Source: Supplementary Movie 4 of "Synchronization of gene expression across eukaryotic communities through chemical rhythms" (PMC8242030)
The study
The authors put two bacterial Mar-type receptors into budding yeast (Saccharomyces cerevisiae), one sensing auxin (IAA) and one salicylic acid (SA). Together they give IAA and SA opposing control over a reporter gene. Cells grow in a microfluidic device while the two chemicals are pulsed out of phase.

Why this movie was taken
It tests the circuit under toxin stress. A "sensitive" strain carrying the reporter is grown with a "killer" strain in which the reporter gene is replaced by viral K1 toxin; the label reads "1:1 coculture". Input pulses last 2 h. Left: transmitted light (DIC). Right: fluorescence, with the short-lived green reporter dEGFP in cyan and constitutive mCherry, used to mark growing cells, in red. Dark, cell-filled regions are killer strain. The three rows are probably three separate positions in the chip (not stated). Imaged every 10 min; the clock runs from 0 to 51.128 h. No scale bar.

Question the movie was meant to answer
How do reporter expression and the layout of the two strains change over time, and how do the positions compare?

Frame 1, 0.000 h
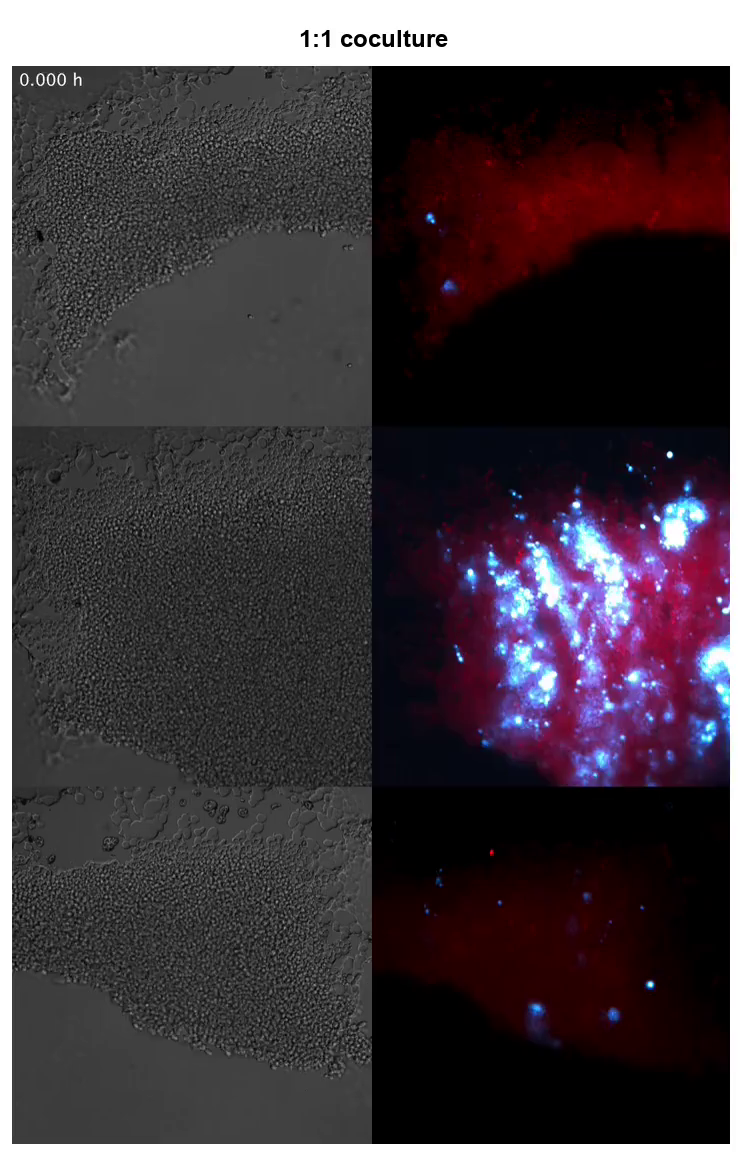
Two budding yeast strains share this chip, both wired to sense auxin (IAA) and salicylic acid (SA) through bacterial Mar-type receptors. These receptors are transcription factors whose hold on DNA changes when the small molecule binds, so alternating 2 h pulses should push the promoter up and down in opposite directions. In sensitive cells that promoter drives dEGFP, whose rapid degradation lets the signal fall soon after transcription stops. In killer cells it drives K1, which in other work binds the cell wall and disrupts the membrane of susceptible yeast, while expressing the toxin precursor grants immunity (PMC6531845). The experiment asks whether sensitive cells can keep growing and following the pulses beside such neighbours.

At time zero, densely packed cells already form a colony at every position, but circuit output differs sharply. In the middle colony, many sensitive cells express dEGFP strongly, in patches and streaks separated by mCherry-dominated lanes. Such patches probably reflect daughters staying beside their mothers; the lanes between them carry mCherry, so they are probably sensitive cells with quieter promoters. The top and bottom colonies carry diffuse mCherry and only scattered dEGFP-positive cells, so most of their sensitive cells are off. Killers are not yet separable: cells along the side flanks are packed but dim in both channels, which could equally be slow-growing sensitive cells. The middle row's raised background leaves unequal display scaling possible, and one frame cannot show pulse phase or killing.

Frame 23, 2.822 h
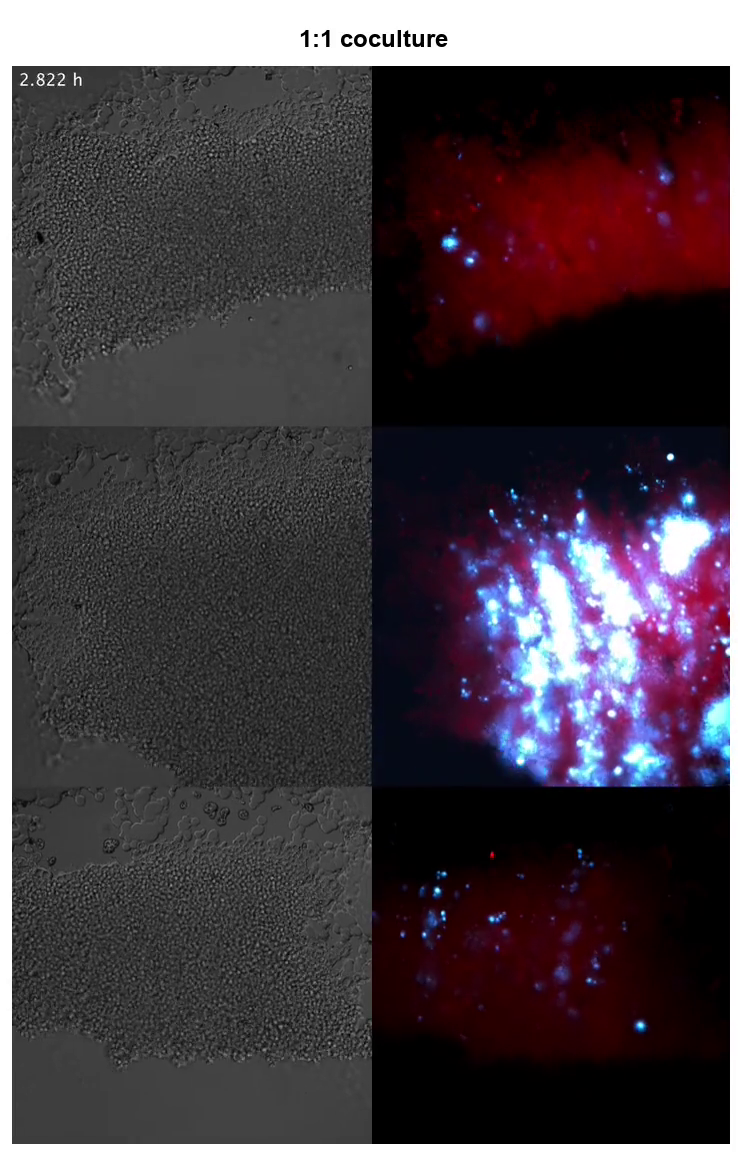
The circuit is switching on at all three positions. In the middle colony, where it was already active, dEGFP rises by about a fifth within the first hour, pauses, and climbs again to a plateau near 2.7 h; sensitive patches brighten and merge into near-continuous streaks. In the top and bottom colonies almost nothing changes until about 1.6 h, and then dim cells appear where little signal was visible. A rise converging on the same time in separate colonies points to the shared chemical input, with the lag in the quiet colonies probably reflecting transcription, translation and fluorophore maturation. If killer cells respond likewise, K1 synthesis should be rising too, unseen here.

Some sensitive cells in the sparse colonies were indeed off. Most of the packed area still carries mCherry without dEGFP, which fits cells whose promoter has not yet responded rather than killers.

Growth meanwhile pushes cells toward the open edge. The top colony's front advances, and the bottom colony loses its first dEGFP-positive groups over its lower edge. New positive cells there form rough columns along this flow, probably lineages drawn out by it. Killing is not evident.

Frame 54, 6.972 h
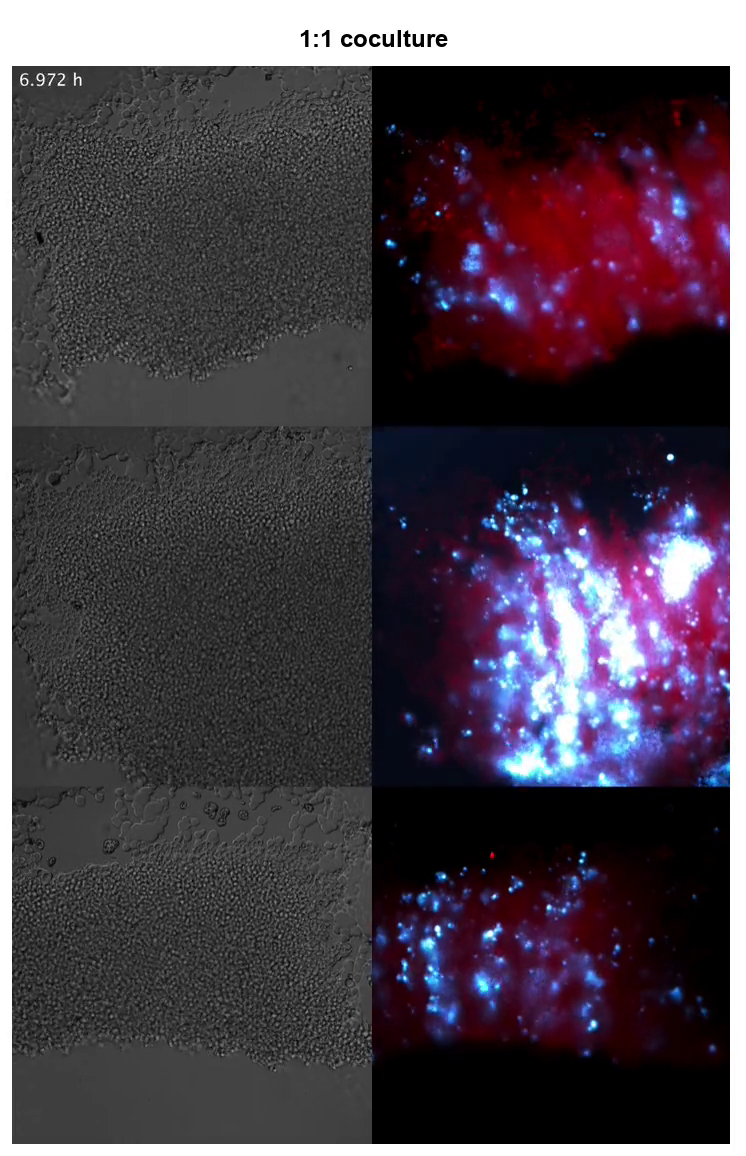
The circuit completes a down-and-up swing: sensitive cells lose dEGFP until about 5.3-5.8 h, then relight by 7 h, consistent with short out-of-phase pulses. The fall probably combines reduced transcription with degradation and growth dilution of dEGFP. Outflow adds to it, since one positive group in the top colony and one bright cell in the bottom colony are carried to the front and lost.

The rebound reaches all three colonies, but the sparse top and bottom ones now show far more positive cells than at 2.8 h. So quickly a gain is more likely unmasking of quiet cells than proliferation. The top colony's centre stays mCherry-lit with little dEGFP, probably sensitive cells whose promoters remain weak. In the middle colony, streaks narrow and then refill, while the brightest patch barely changes, perhaps because the display is saturated.

The top colony's front advances, so growth continues. If killers follow the same promoter, K1 synthesis has cycled too, but no clearing of sensitive cells is evident.

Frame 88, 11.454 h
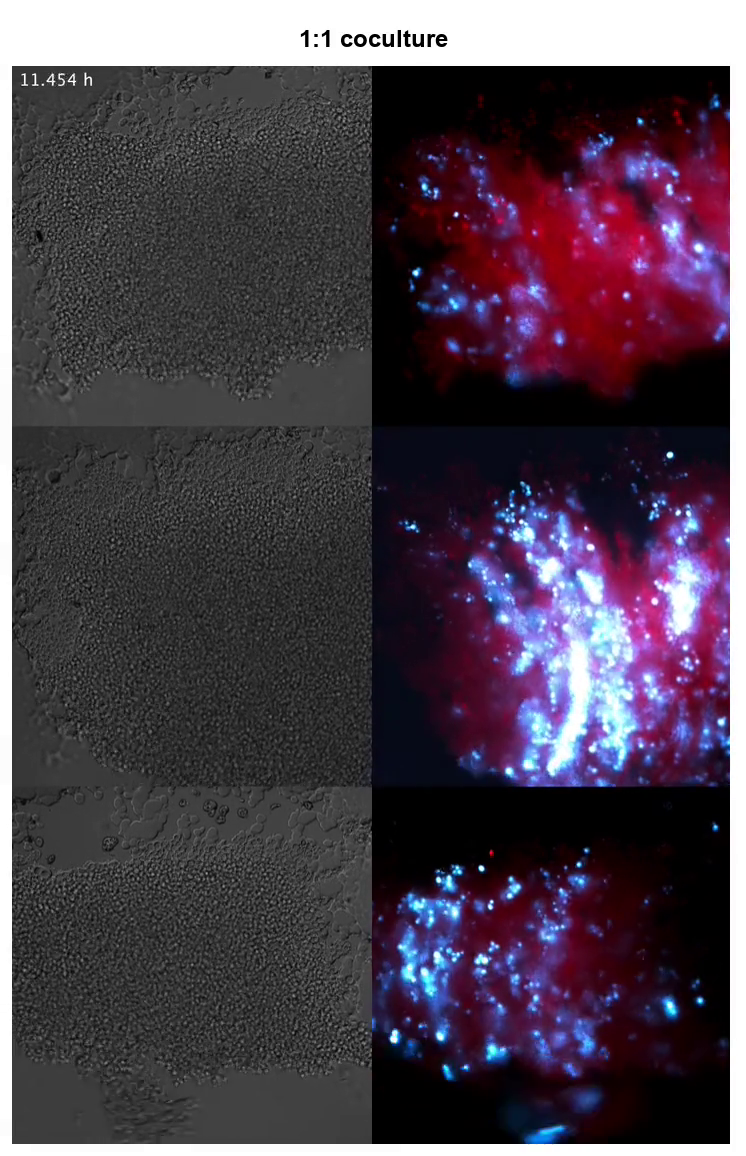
The circuit runs a second full cycle. Sensitive cells in all three colonies reach a dEGFP peak near 7.6-7.8 h, dim to a trough around 10-10.5 h, then switch back on abruptly by 11.5 h. mCherry persists through the trough, so the fall reflects the promoter and dEGFP turnover rather than death. The relit cells in the top and bottom colonies include many that had faded from view, which strengthens the unmasking idea.

The layout shifts more in the middle colony: its two dEGFP domains narrow, and the brightest patch shrinks without refilling yet. Outflow and lineage displacement could explain this; K1 killing is possible but unproven.

Growth still drives cells outward, and from about 11.1 h the bottom colony sheds a loose mass containing dEGFP-positive cells beyond its front. These detached cells streak during the exposure, so they are moving fast in the medium.

Packed regions dark in both channels remain the only killer candidates, but the bottom colony's far flank is a weak one: it has been dim since the start, and in companion recordings of the circuit, apparently without killers, packed side flanks are dim too. Slow growth with little mCherry would look the same.

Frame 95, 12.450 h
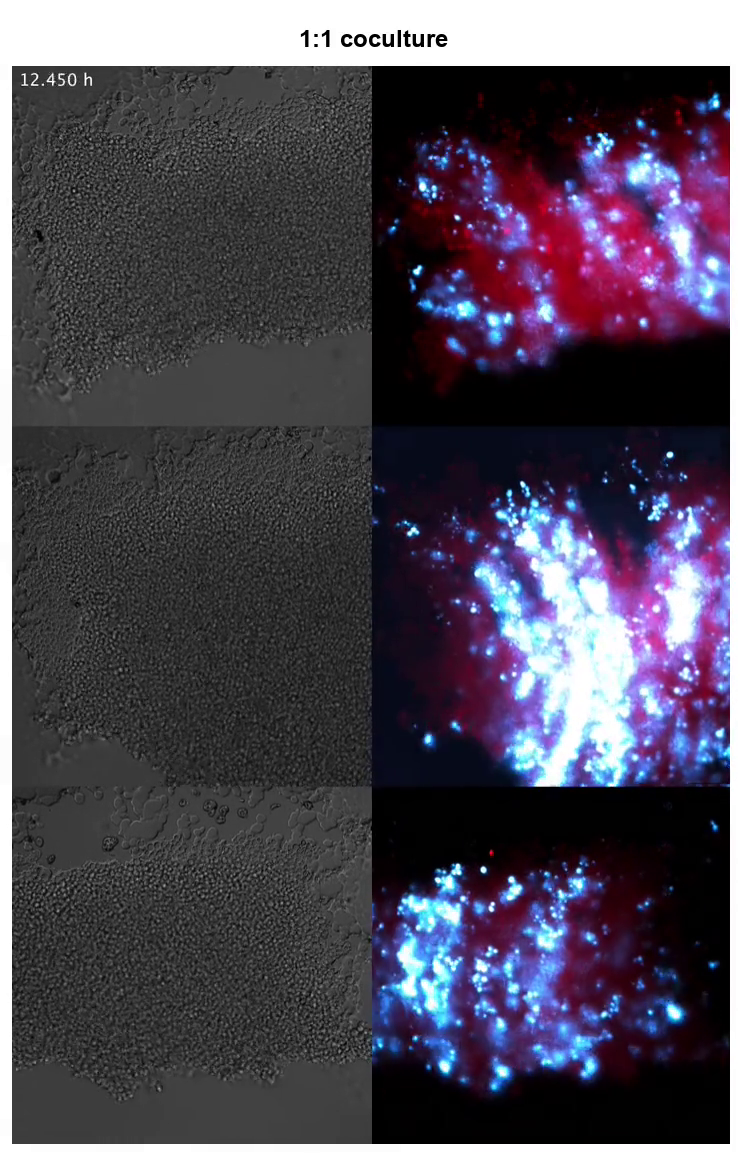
The promoter stays in its on phase: dEGFP climbs steadily in sensitive cells of all three colonies and shows no downturn by 12.45 h. Accumulation probably outpaces degradation and growth dilution. In the middle colony the shrunken bright patch refills and merges with its neighbours into one domain, so its earlier narrowing was mostly reporter decline rather than K1 killing, though display saturation hides the true peak. In the bottom colony, established clusters brighten in place, and a dim band of cells emerges between them. The top colony's centre gains only modest signal. The troughs so far lie about 4.7 h apart. In a companion recording labelled as a 4 h stimulus the circuit cycles every 4.5 h or so on the same kind of clock, so this is close to what back-to-back 2 h pulses would give.

The fronts no longer simply advance. The bottom colony's loose mass is gone within ten minutes, and the top front and the middle colony's lower corner recede, leaving a few dEGFP-positive cells behind at that corner. Medium flow probably strips loosely held edge cells faster than growth replaces them; mCherry-bearing cells are lost too, so this need not be killing.

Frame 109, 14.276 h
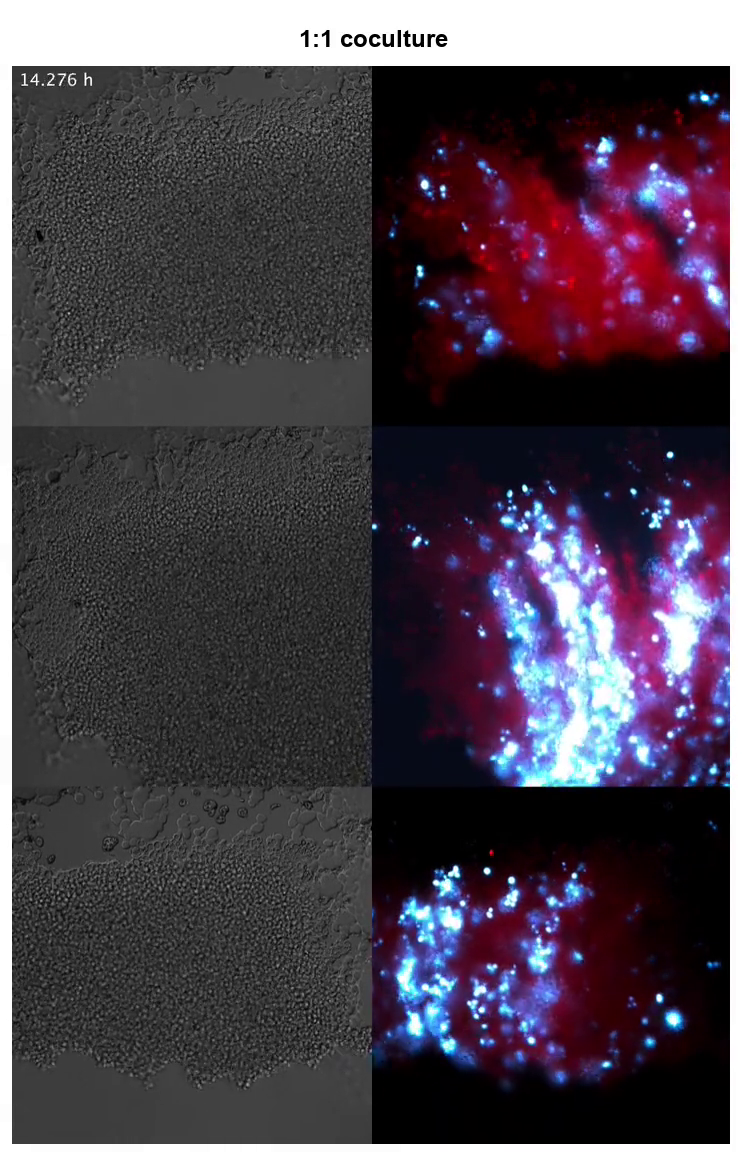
The promoter enters its third off phase. dEGFP peaks near 12.7 h and then falls in all three colonies, about 5 h after the previous peak, so the cycle length is holding. The fall is already clear in the top and bottom colonies by 13.1 h, when the saturated middle colony has barely moved. The decline probably follows the input switch, with degradation and growth dilution clearing what was made; in the top colony the signal halves in little over an hour. There most sensitive cells fade until mCherry dominates, so those cells remain but have gone quiet. The middle colony's saturated domain separates into lanes and individual cells, still very bright.

The response is uneven: in the bottom colony the diffuse dEGFP and edge cells dim, while compact clusters and round cells along the rear margin stay bright. These may be dividing slowly and diluting little, or may have started from higher levels. Similar bright rear-margin cells appear in companion recordings that seem to lack killers, so K1 injury is not needed.

At the fronts, growth and stripping alternate. The middle colony's corner refills by 13.1 h and is lost again by 13.6 h, and the bottom colony sheds dEGFP-positive cells around 13.3 h. That turnover explains local losses without killing.

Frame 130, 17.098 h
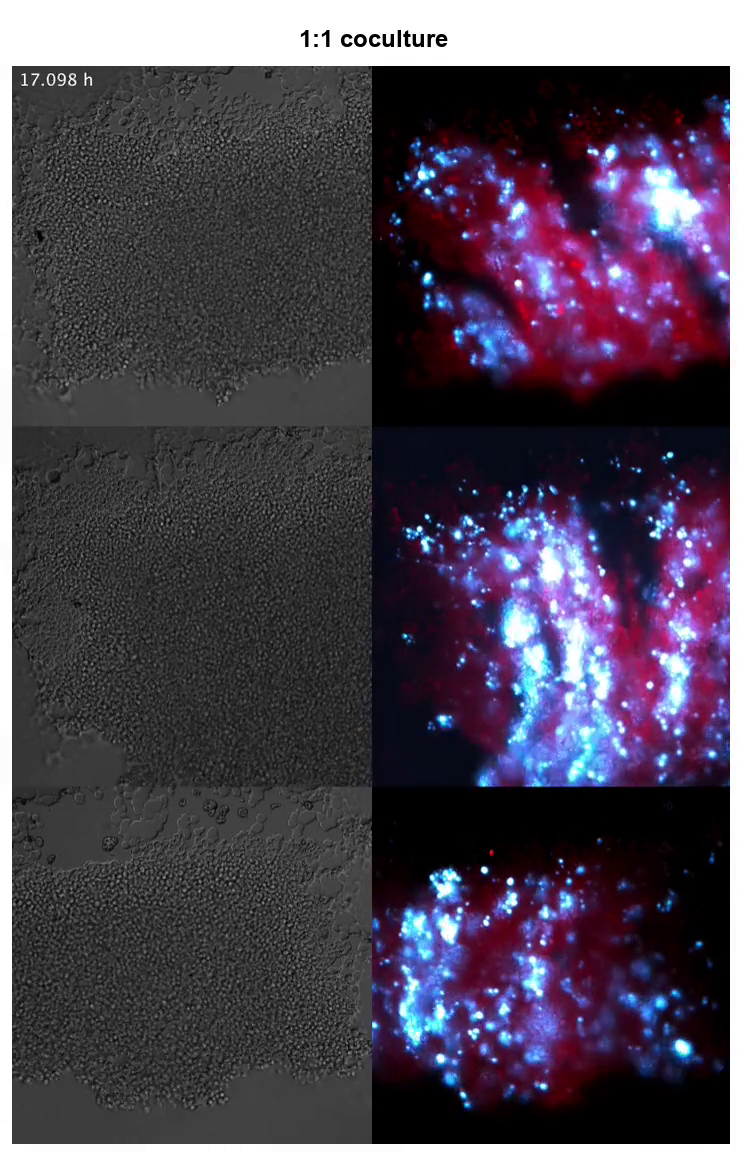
The circuit completes its third off phase and re-enters an on phase: sensitive cells in all three colonies keep losing dEGFP to a trough near 15.3-15.8 h, relight from about 16.1 h and are still rising at 17.1 h. The trough falls about 5.4 h after the last, a little later than the earlier spacing. In the top colony, mCherry-lit cells that had gone quiet now switch on across the centre, confirming that they are responsive sensitive cells.

In the bottom colony, many single round cells and small clusters stay bright and nearly fixed in place through the trough. That fits slow growth, with little dilution or displacement, though impaired reporter turnover or injury could also explain it.

Cells also light up on that colony's far flank, so at least part of that dim area is sensitive. Better killer candidates are the top colony's sharpening lanes, dark in both fluorescence channels yet filled with cells in DIC. Growth probably draws these lanes out between sensitive lineages; their edges show no clear killing.

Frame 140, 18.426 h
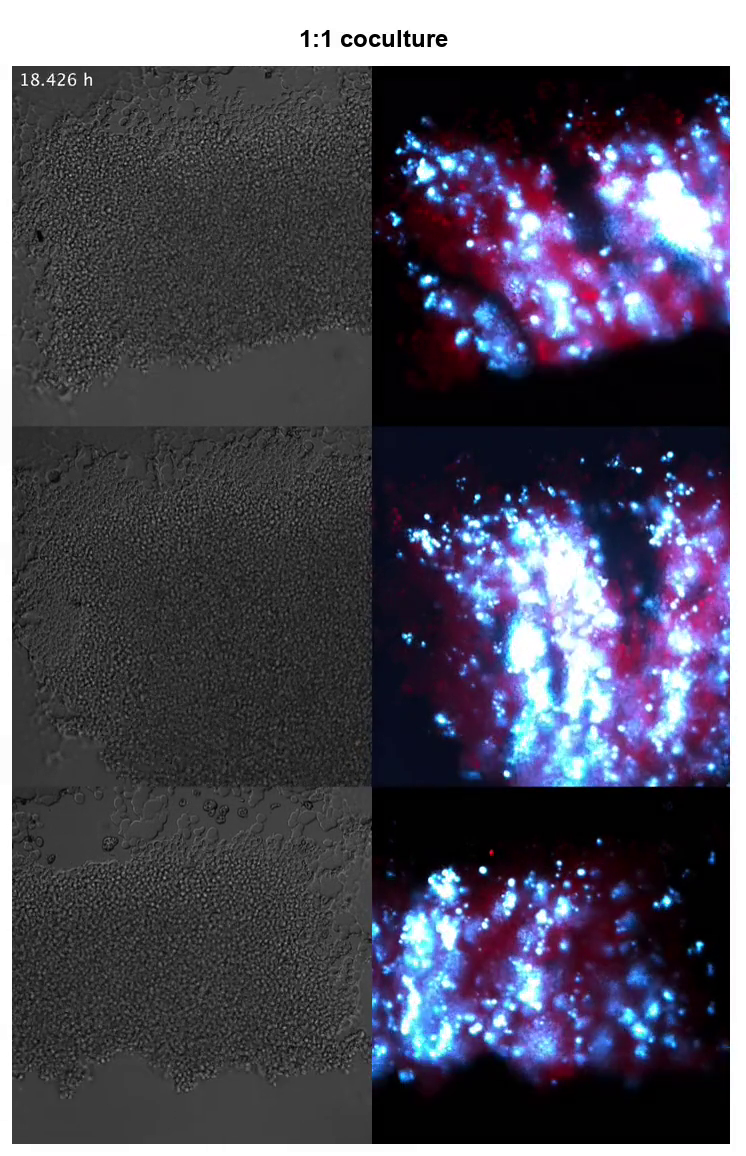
The promoter's fourth on phase is approaching its peak. Sensitive cells in all three colonies gain dEGFP with no downturn by 18.4 h. That is already about 5.7 h after the last peak, so this cycle is running longer than the previous ones. The top colony responds most visibly: its bright domain enlarges, and mCherry-dominated cells in the centre light up. Saturation hides further gain in the middle colony's core.

The top colony's central and curved lanes, and the middle colony's dark wedge, stay dark in both channels while neighbours brighten. This strengthens the killer reading, because off-phase sensitive cells should light up now and carry mCherry.

Growth pushes the top and bottom fronts outward until 17.4 h, then both lose large bulges by 17.8 h; the middle colony's corner refills and is lost by 17.9 h. Medium flow probably strips these cells, a mechanical loss rather than selective killing. Not all of the bottom colony's bright cells stay put: a bright far-flank group drifts to the edge and leaves.

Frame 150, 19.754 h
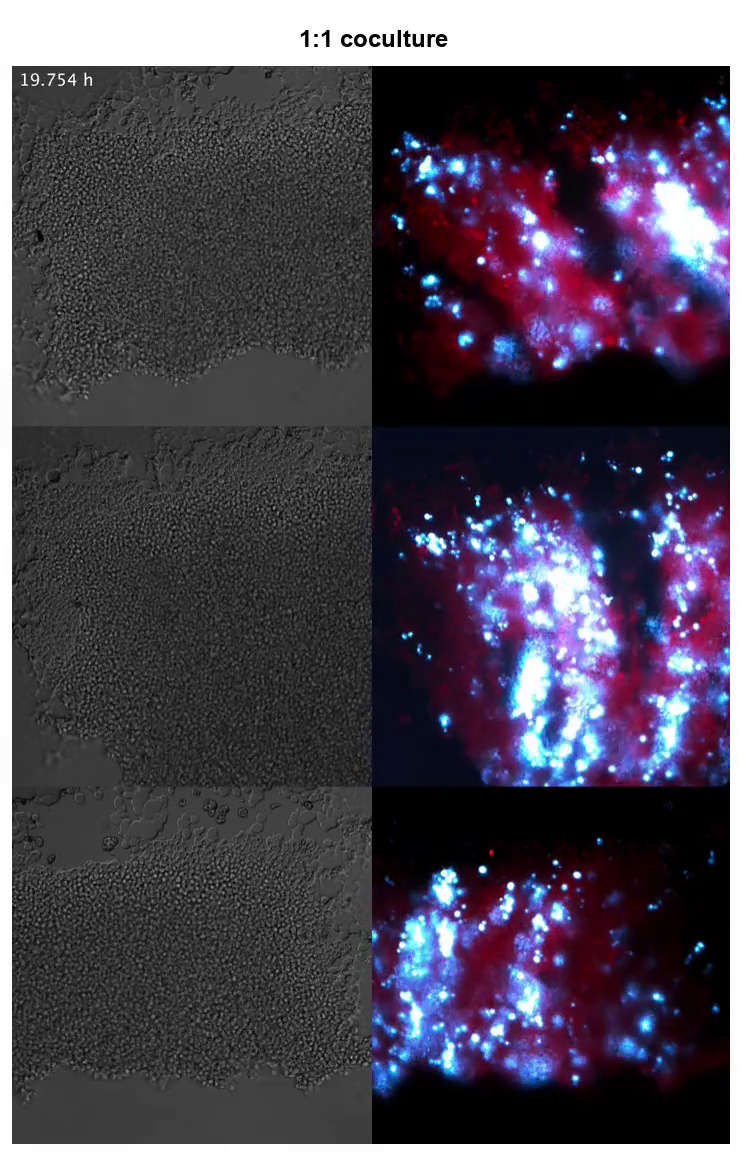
The circuit enters its fourth off phase in all three colonies. dEGFP peaks together at 18.6 h, then declines through 19.75 h. Successive peaks near 7.7, 12.7 and 18.6 h are spaced 5.0 and then 5.9 h, so the cycle has begun to lengthen. It does so in step at all positions, which points to the shared input rather than to local effects of the killers. In the top colony, sensitive cells across the centre return to mCherry-dominated, so they persist but have stopped replenishing the reporter. The middle colony's saturated core breaks up into individual cells and lanes. In the bottom colony diffuse dEGFP fades fastest, while compact clusters and round cells stay bright, as in the last decline.

The middle colony's dark wedge looks longer and sharper, but neighbours losing dEGFP would exaggerate that, so killer expansion is only a guess. The top colony's front pushes outward and then loses a bite by 19.75 h, taking dEGFP-positive cells with it. This is probably stripping by flow; selective killing is still not visible.

